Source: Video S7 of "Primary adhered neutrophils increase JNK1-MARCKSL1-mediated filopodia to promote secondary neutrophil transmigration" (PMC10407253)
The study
The authors use cultured human endothelial cells and live imaging of fluorescent biosensors to ask which signalling pathways in the endothelium respond when neutrophils adhere and cross.

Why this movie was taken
It is a test of the sensor cell line, without neutrophils. Blood outgrowth endothelial cells (BOECs) stably express two kinase translocation reporters (KTRs) and a nuclear marker. A KTR moves from nucleus to cytoplasm when its kinase becomes more active, and back when activity falls. Three greyscale confocal panels show the same field: left, nuclear marker (labelled 3xNLS; iRFP670); middle, JNK-KTR (mCherry); right, p38-KTR (mKO-MK2). Cells were starved for 4 h in basal medium. The inflammatory cytokine TNFα (10 ng/mL) is added at 20 min. One frame every 30 s; the printed clock (min:sec) runs from 00:00 to 40:00. Scale bar 50 µm.

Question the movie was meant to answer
Does the distribution of each reporter between nucleus and cytoplasm change after TNFα is added, and if so, when, how much and in which cells?

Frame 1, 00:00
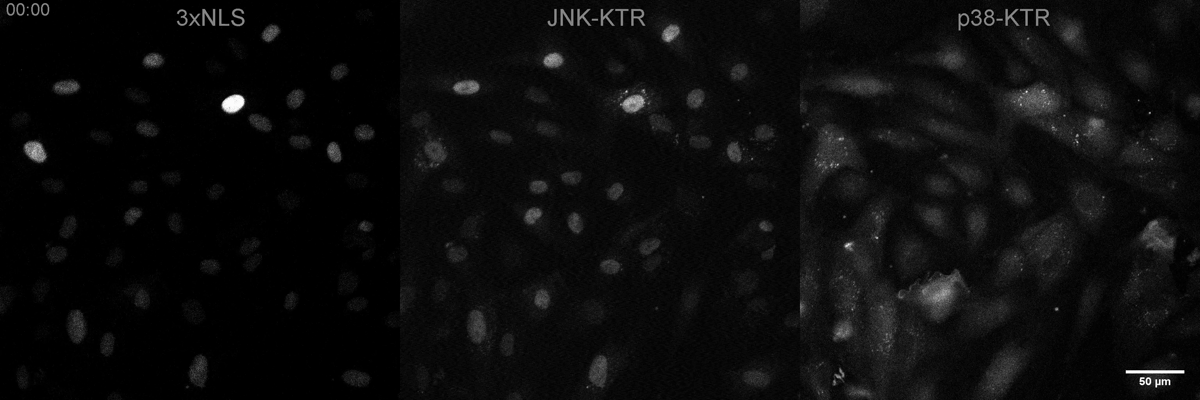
These endothelial cells form a monolayer in which each cell carries two readouts of stress-kinase activity. The JNK reporter shuttles continually between nucleus and cytoplasm; phosphorylation by JNK weakens its import signal and favours export. The p38 reporter is built on MK2, a p38 substrate whose nuclear localisation signal is masked and export signal exposed when p38 binds and phosphorylates it [PMC3990705]. TNFα normally binds TNFR1, whose adaptor complex activates TAK1 and other MAP3Ks; these drive MKK4/7 to JNK and MKK3/6 to p38, usually within minutes. The experiment asks whether both reporters follow in these cells, and whether all cells respond alike.

At the start, 20 min before the cytokine, JNK activity appears low in most cells: JNK-KTR fills the oval nuclei, about four times brighter than the cytoplasm beside them. A cell at the left edge seems to hold more reporter outside its nucleus, but much of that is bright perinuclear puncta, so it is poor evidence of higher basal JNK activity. The p38-KTR is more evenly shared, with cell bodies visible and only modest nuclear enrichment in many cells. The enrichment is clearest in a small group near the centre of the field; in large, bright cells basal p38 activity is harder to judge. Bright puncta around some nuclei are probably vesicles or reporter aggregates. 3xNLS intensity varies greatly between nuclei, most likely reflecting expression level, so signalling must be read from each cell's own nucleus-to-cytoplasm ratio.

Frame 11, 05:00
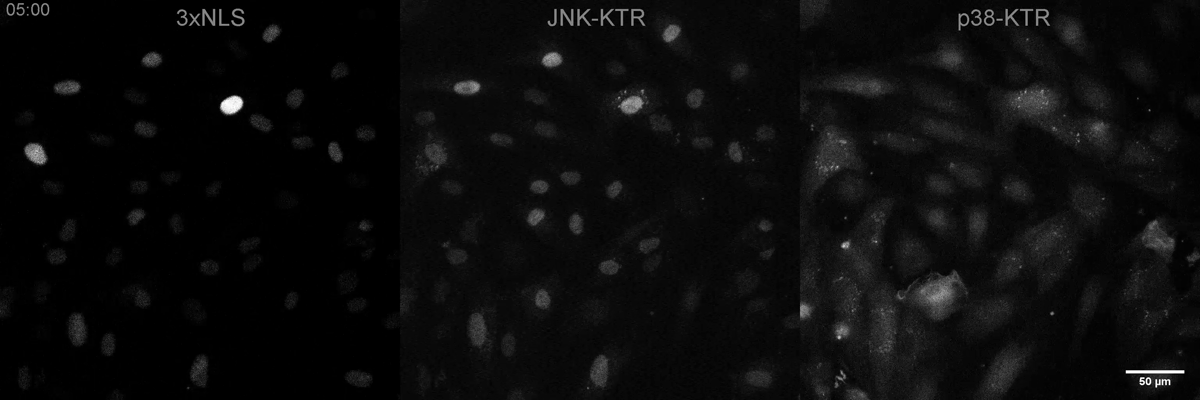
Both stress-kinase pathways stay near their resting state in this pre-TNFα interval. JNK-KTR remains concentrated in the same nuclei, with no matching gain in the surrounding cytoplasm, and p38-KTR keeps its diffuse, cell-by-cell pattern. Because KTRs shuttle continually, a steady distribution means import and export are balanced, not that the reporters are immobile. It also suggests that any stress from the medium change 4 h earlier has settled, and that imaging itself is not visibly activating JNK or p38.

All three signals dim by about 10%, nucleus and cell body together, including 3xNLS, which is not a kinase sensor. Most of the loss comes in the first 2 min and then levels off, which fits focus or imaging conditions settling better than export or steady bleaching. The cells barely move, as expected of a settled monolayer, and the cell at the left edge keeps its extra perinuclear JNK-KTR, so that pattern is stable over these minutes.

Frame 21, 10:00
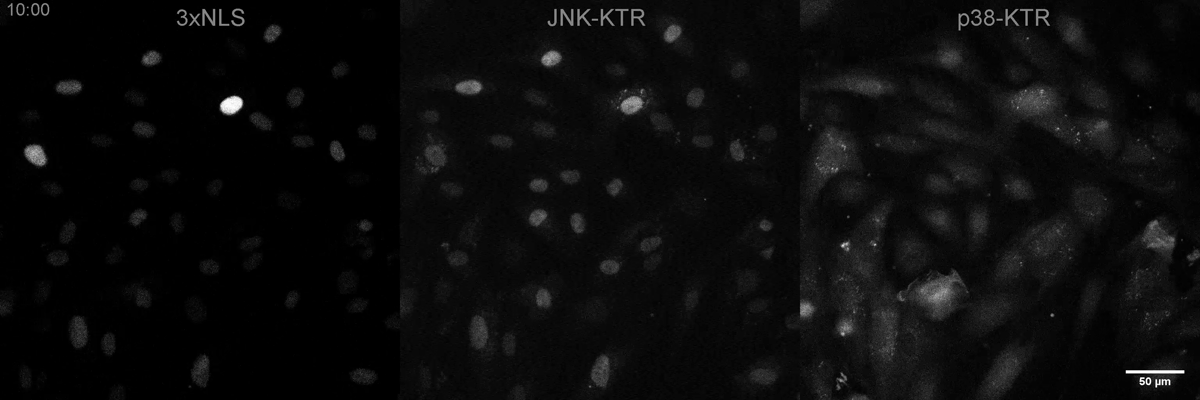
Neither stress-kinase pathway visibly switches on, and the cells are still at rest 10 min before TNFα. JNK-KTR stays concentrated in the same nuclei with dim cytoplasm around them, and p38-KTR keeps each cell's own pattern, with no consistent shift across the monolayer. Ten minutes of stable balance between import and export gives a usable baseline, and makes spontaneous JNK or p38 pulses of appreciable size unlikely in the cells that can be read.

The brightest p38-KTR cell keeps its bright, irregular margin with little net movement. That rim is probably folded or thicker cytoplasm in a high expresser, so its brightness alone does not indicate high p38 activity. Fine p38-KTR puncta rearrange slightly around nuclei in otherwise stationary cells, which fits mobile vesicles, perhaps endosomes or lysosomes. Several larger bright bodies at the left of the field, roughly 7–13 µm across, stay in place, though one becomes lobed. They are too large for ordinary endosomes and are more likely blebs, rounded fragments or debris. Both kinds of bright structure should be left out of any nucleus-to-cytoplasm ratio.

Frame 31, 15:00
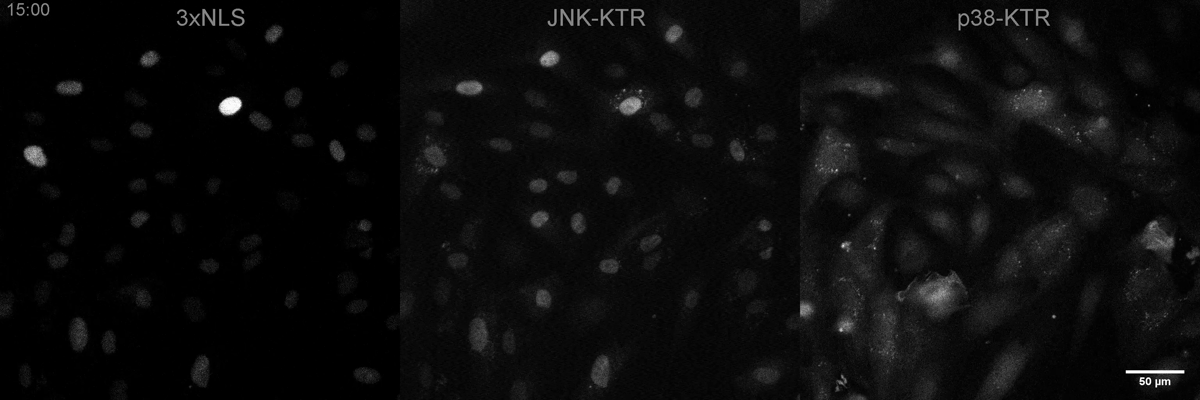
The monolayer is still at rest five minutes before TNFα. JNK-KTR stays nuclear in the same cells, with no gain in their cytoplasm, and p38-KTR keeps each cell's own distribution, so import and export remain balanced. With 15 min of flat baseline, any later shift shared by many cells would be hard to blame on spontaneous drift. The cell at the left edge still carries its perinuclear JNK-KTR puncta, another sign that this is a stable feature of the cell rather than a JNK pulse.

The resting cells are not inert. Fine p38-KTR puncta keep rearranging within stationary cell bodies, as vesicle traffic would, and the small bright cell near the right edge changes its folded outline and looks brighter. It is probably ruffling or partly rounding; thicker cytoplasm in the focal plane would brighten it without any change in p38 activity.

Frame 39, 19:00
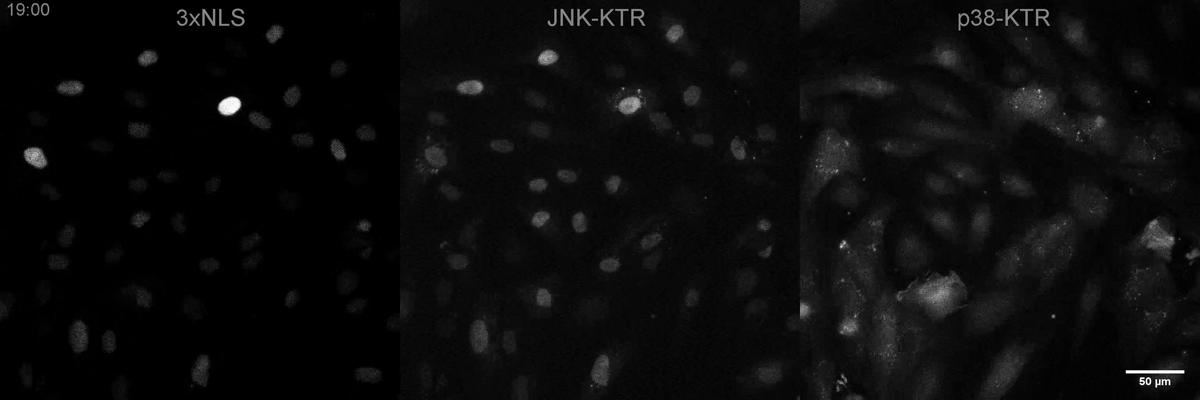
Both stress-kinase pathways are still at rest one minute before TNFα. JNK-KTR remains nuclear in the same cells with no cytoplasmic gain, so the monolayer enters stimulation with about 19 min of flat JNK baseline.

The p38 baseline reads best in a group of cells near the centre of the field, where p38-KTR forms soft ovals that coincide with the JNK-KTR-filled nuclei and are nearly twice as bright as the cytoplasm around them. Import probably outweighs export there, as expected of low p38 activity, and these cells should show loss of nuclear reporter clearly if TNFα activates p38. The large, brightly expressing cells are harder to judge because thick cytoplasm overlies or surrounds the nucleus.

Puncta continue to shuffle within stationary cells, and the small bright cell near the right edge slightly reshapes its folded margin, probably ordinary vesicle traffic and ruffling unrelated to kinase activation.

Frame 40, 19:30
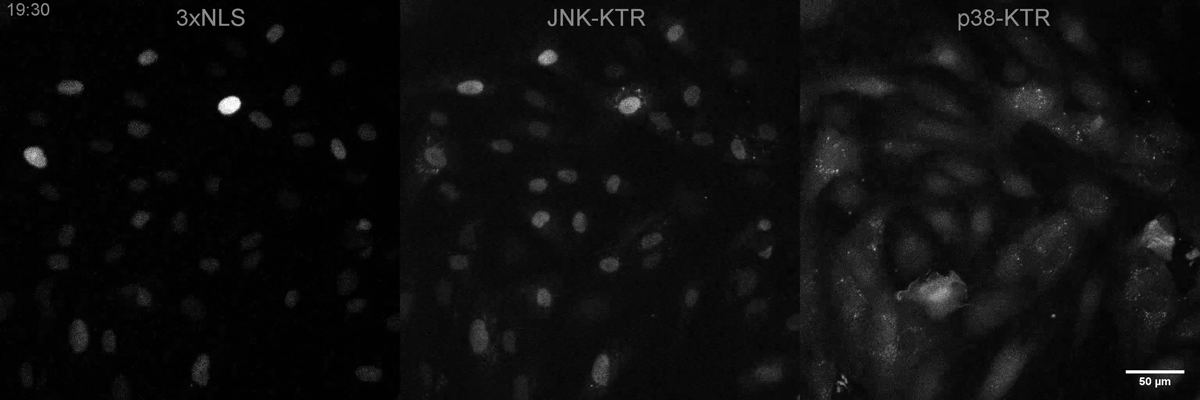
Neither stress-kinase pathway has responded yet. JNK-KTR still fills the same nuclei above dim cytoplasm, and the p38-KTR ovals near the centre of the field persist with no loss to the cytoplasm around them.

What changes is at the surface of the monolayer. The large bright p38-KTR bodies at the left of the field vanish within one 30 s interval, while the cells beneath and the large bright cell beside them keep their positions and outlines. Vesicle traffic or kinase-driven export would hardly remove whole bodies this quickly and leave the cells intact. They were probably loosely attached blebs or fragments shed by reporter-expressing cells and swept off by fluid movement. In the same 30 s the background rises in all three channels, including areas without nuclei, so the solution or the acquisition changed at that moment. Handling the dish for TNFα addition would explain both, in which case the cytokine may have arrived slightly before the nominal 20:00. The fine perinuclear puncta stay within the cell bodies.

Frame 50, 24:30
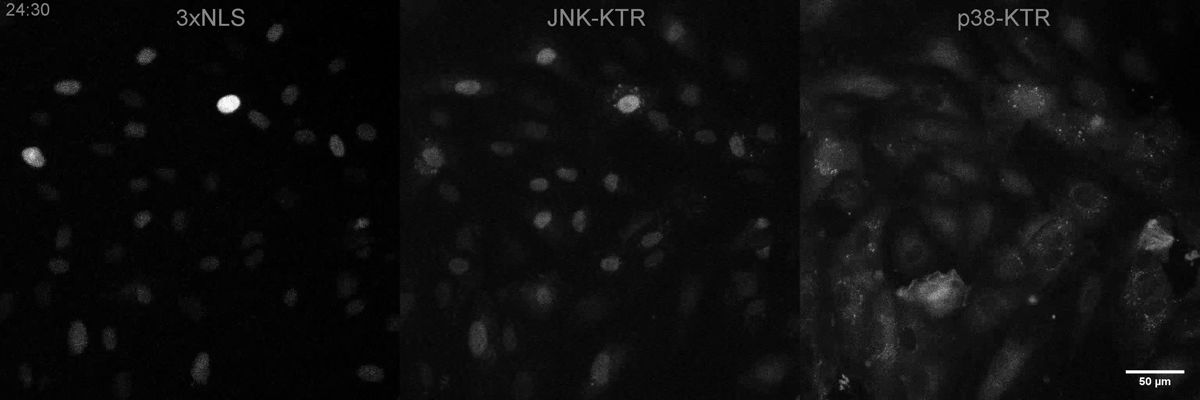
Both stress pathways are now switching on, about four minutes after TNFα, but unevenly across the monolayer. Through 23:00 the cells look close to baseline; the clearest shift comes between 23:30 and 24:30. p38-KTR empties from several nuclei, so that the cell just above the large bright cell, a neighbour below it and the large cell at the right edge show dark ovals within brighter cytoplasm. JNK-KTR fades in several nuclei, and one in the lower centre of the field gains a cytoplasmic haze, while 3xNLS marks the same nuclei with little change, so focus loss or bleaching is an unlikely full explanation. Roughly a third of the readable cells have clearly shifted each reporter.

The delay fits the steps from TNFR1 through MAP3Ks and MKKs, with reporter export adding its own lag. The central group splits. Three of its cells have already lost part of their nuclear p38-KTR, although their soft ovals are not yet dark, while their JNK-KTR is still mostly nuclear. Two neighbours show no fall in either ratio. So the p38 reporter can move ahead of the JNK reporter in the same cell, and adjacent cells differ in timing, perhaps because receptor or upstream kinase levels differ.

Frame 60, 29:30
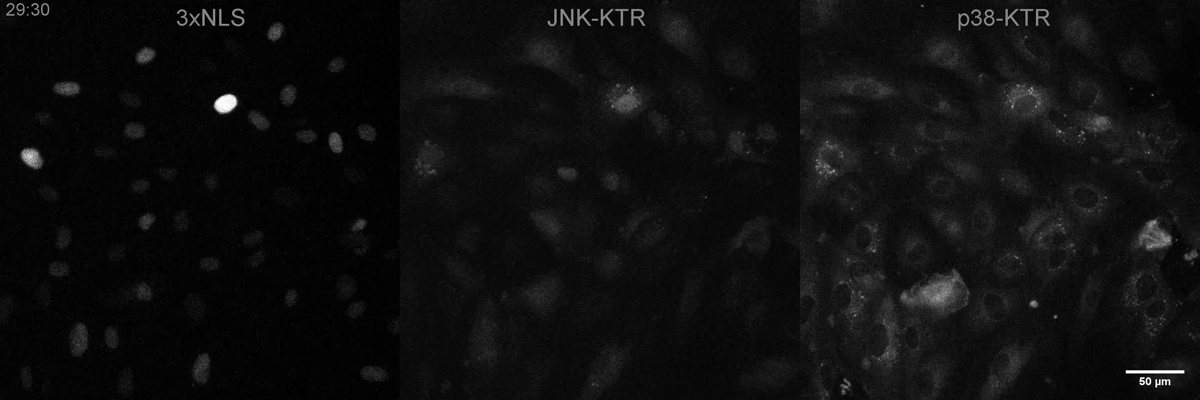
The TNFα response now spreads through most of the monolayer, with JNK and p38 both active. JNK-KTR leaves nucleus after nucleus, mostly between 24:30 and 27:00, and elongated cell bodies appear faintly where bright ovals had been. The same nuclei keep their 3xNLS, so the reporter has moved into the larger cytoplasm, which dilutes it, rather than the nuclei being lost. p38-KTR increasingly outlines dark nuclei within brighter cytoplasm, as expected if phosphorylated MK2 reporter is exported. In most readable cells p38-KTR shifts one to two minutes before JNK-KTR; p38 may be activated sooner, or the MK2 reporter may simply be exported faster.

Two cells of the central group still hold JNK-KTR in the nucleus at 29:30, one fading. The cell with the brightest 3xNLS loses its nuclear JNK-KTR only partly and slowly, although its p38-KTR already surrounds a dark nucleus, so it has sensed TNFα. Reporter load alone is a poor explanation, because an upper-left cell with equally bright nuclear JNK-KTR emptied by about 27:00. Several neighbours to its right share the pattern, with dark p38-KTR nuclei while JNK-KTR lingers, which suggests a slower or weaker JNK branch in this cluster.

Cell edges also change: one cell in that cluster extends tapered processes, and a bright folded border appears beside a pair of cells right of centre. This may be a response to TNFα, but the reporters do not show its cause.

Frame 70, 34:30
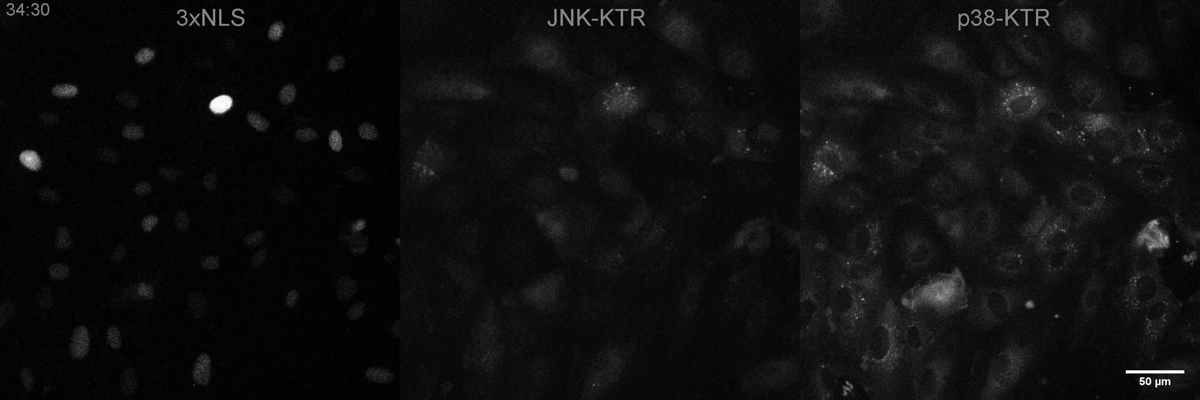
The TNFα response has moved from spreading to holding: about 14 min after the cytokine, most cells keep both JNK and p38 active. JNK-KTR does not visibly refill the emptied nuclei, and p38-KTR still surrounds dark nuclei across much of the monolayer. Because export must be continually maintained against import, this plateau means kinase activity still outweighs dephosphorylation. In other cells, phosphatases and A20 later restrain such signalling, but no general reversal is visible yet.

The stragglers are catching up. The brightest-3xNLS cell gradually loses its distinct JNK-KTR nucleus, leaving more even signal with puncta, so its JNK branch was slow, not unresponsive, and the slow cells to its right are emptying too. Of the two central holdouts, one has largely lost its nuclear JNK-KTR. The other dims slightly but keeps its reporter in the nucleus with no gain in the cytoplasm, so this is not export. Its p38-KTR also remains a nuclear oval at its resting ratio. Failure of both reporters to move points to weak signalling upstream of both kinases, perhaps from few receptors.

The folded border beside the paired cells right of centre grows more prominent, and the cell with tapered processes keeps them, so edge remodelling continues alongside the kinase plateau.

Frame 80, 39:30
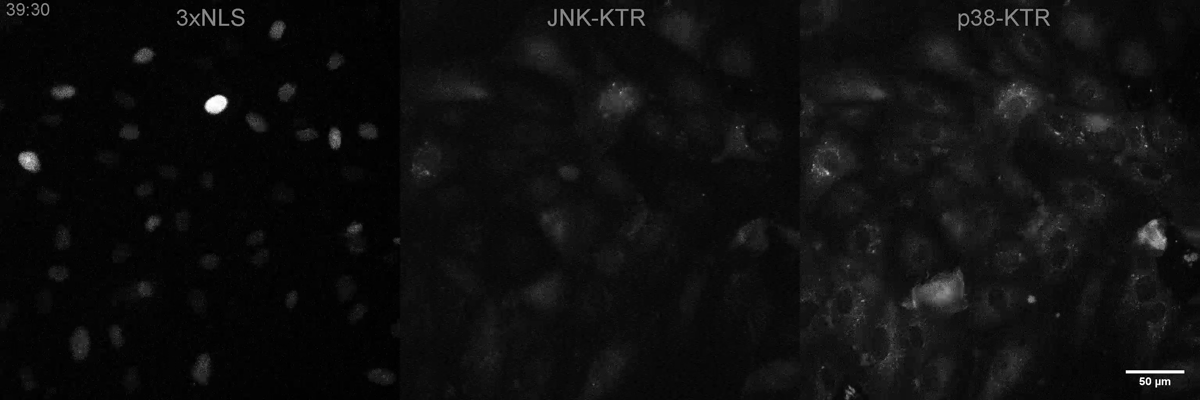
The TNFα response is still holding about 19 min after the cytokine: JNK-KTR stays dispersed through most cell bodies without visibly refilling their nuclei, so JNK activity still outweighs dephosphorylation.

Most of the p38 branch is holding as well. Dark p38-KTR nuclei remain in many cells, including those near the right edge, and in the brightest-3xNLS cell the nucleus stays darker than its ring of puncta, although its outline softens at the end. The image is softer at this point, as it was around 31:00–33:00, so blurred nuclear edges do not by themselves mean import has overtaken export. A possible exception is a few cells, notably the elongated cell at the upper left: its dark p38-KTR nucleus was visible at 34:30 and fills in by about 36:30, while the image is still crisp, and JNK-KTR stays dispersed. Early p38 decline, perhaps through phosphatases such as DUSP1, could do this; the cell also brightens at one tip, so thicker cytoplasm over the nucleus is an alternative.

The remaining central holdout still has nuclear JNK-KTR with dim cytoplasm and a soft p38-KTR oval, which favours a persistently weak response over mere delay. Overall, TNFα moves both reporters in most cells within roughly 4–10 min, with variable timing and extent, and JNK shows no clear recovery within this movie.

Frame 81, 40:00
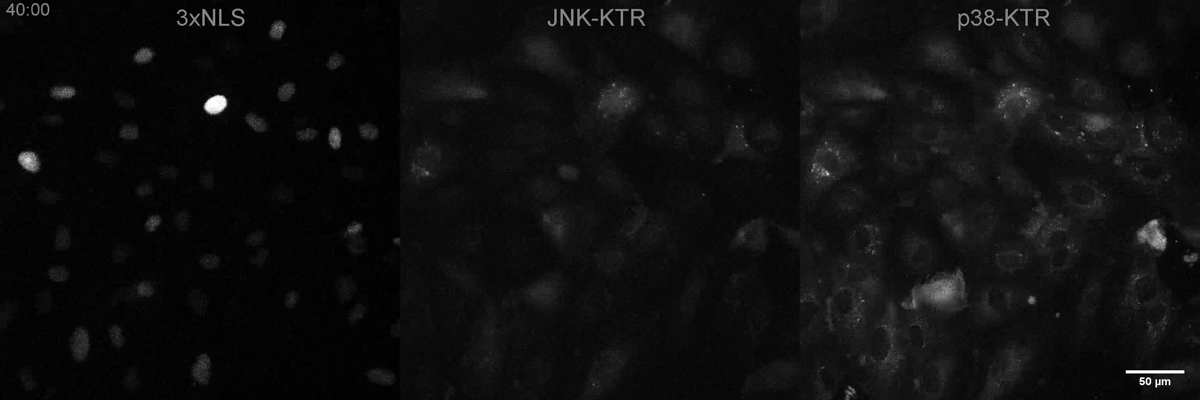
Both pathways end the movie still engaged, about 20 min after TNFα, with no kinase change resolvable in this last 30 s. JNK-KTR remains dispersed through most cell bodies, and the remaining central holdout keeps about three-quarters of its starting nuclear JNK-KTR with no gain in its cytoplasm, so its weak response persists to the end.

p38-KTR still outlines dark nuclei in several cells, including some in the lower left and right of the monolayer, with the same distribution as 30 s earlier. In the brightest-3xNLS cell the nucleus is hard to separate from its ring of puncta in this soft final image, but its measured balance between nucleus and cytoplasm has not reversed, so p38 decline there is not supported. Only a few cells, such as the elongated one at the upper left, have a p38-KTR nucleus that has partly refilled. Whether phosphatases later switch either pathway off lies beyond this recording.

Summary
Each endothelial cell balances import and export of two kinase reporters. At rest, JNK-KTR accumulates in nuclei and p38-KTR is diffuse or modestly nuclear. TNFα normally signals through TNFR1, TAK1 and MKKs to JNK and p38; reporter phosphorylation then favours export.

The monolayer stayed at rest from 00:00 to 19:30, with stable distributions despite ruffling and moving puncta. At 19:30 several large bright p38-KTR bodies vanished and the background rose in all channels, probably as TNFα was added. Cells remained near baseline until about 23:00. Between 23:30 and 24:30, p38-KTR began leaving some nuclei and JNK-KTR began fading in others. In most cells p38-KTR moved one to two minutes before JNK-KTR. The response spread through most cells by 29:30, with the largest JNK-KTR loss between 24:30 and 27:00. 3xNLS still marked the nuclei, so this was reporter redistribution, not nuclear loss. Most cells held the response at 34:30 and through 40:00, so kinase activity probably still outweighed dephosphorylation. One central cell kept both reporters nuclear to the end. From about 27:00 some cell edges also folded or extended processes.

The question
Yes: both reporters shift from nucleus to cytoplasm in nearly all readable cells, starting about 3.5–4.5 min after TNFα and becoming widespread by about 10 min. Half of the shift was reached at about 25:00–26:00 for p38-KTR and 26:00–27:00 for JNK-KTR in the typical cell. Relative to nucleus, cytoplasmic JNK-KTR rose about 3- to 4-fold and p38-KTR about 1.7- to 1.8-fold by 29:30–34:30. Of 40 cells measured, 39 shifted JNK-KTR clearly and durably; the exception is the central holdout. p38-KTR has a diffuse baseline and overlying cytoplasm, so its extent is harder to judge, and fold changes of two different reporters should not be compared as kinase activities.

The movie answers whether, when and in which cells, and gives an approximate size for the shift; very faint cells are unreadable. Without a vehicle control, it cannot exclude a contribution from fluid addition.

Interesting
1. Neighbouring cells differ in timing and strength: one central cell retained nuclear JNK-KTR and its resting p38-KTR ratio through 40:00 while its neighbours responded. Failure in both branches suggests weak signalling upstream of both kinases, perhaps few receptors. I am confident that neither reporter moved, but not of the cause. TNFR1, phospho-JNK and phospho-p38 staining after imaging would test this.

2. The two branches separate in time. p38-KTR usually leads, and the gap is widest in the brightest-3xNLS cell and several cells to its right, where p38-KTR surrounded dark nuclei while JNK-KTR lingered. Reporter load is unlikely, since a cell with equally bright nuclear JNK-KTR emptied quickly. Slower JNK signalling in these cells is possible, but part of the general lag may come from different export rates of the two reporters. Later, p38-KTR partly refilled a few nuclei, notably in an elongated upper-left cell, while JNK-KTR stayed dispersed; early p38 decline or overlying cytoplasm could explain that, and confidence is low. Longer z-stacks, with DUSP1 knockdown, would help.

3. Perinuclear puncta coincide in the two reporter panels and persist after TNFα. They may be endolysosomes holding degraded reporter; confidence is moderate for vesicles, low for identity. Spectral overlap could make one reporter's puncta appear in both panels. LysoTracker in single-reporter cells would test both.

4. Cell borders become folded and bright in places after the addition, and bright lines also appear along some borders after TNFα in the companion ERK/Akt reporter movie. Early edge ruffling or junction remodelling is likely, but fluid addition could also cause it. A vehicle control with a junction marker would decide.

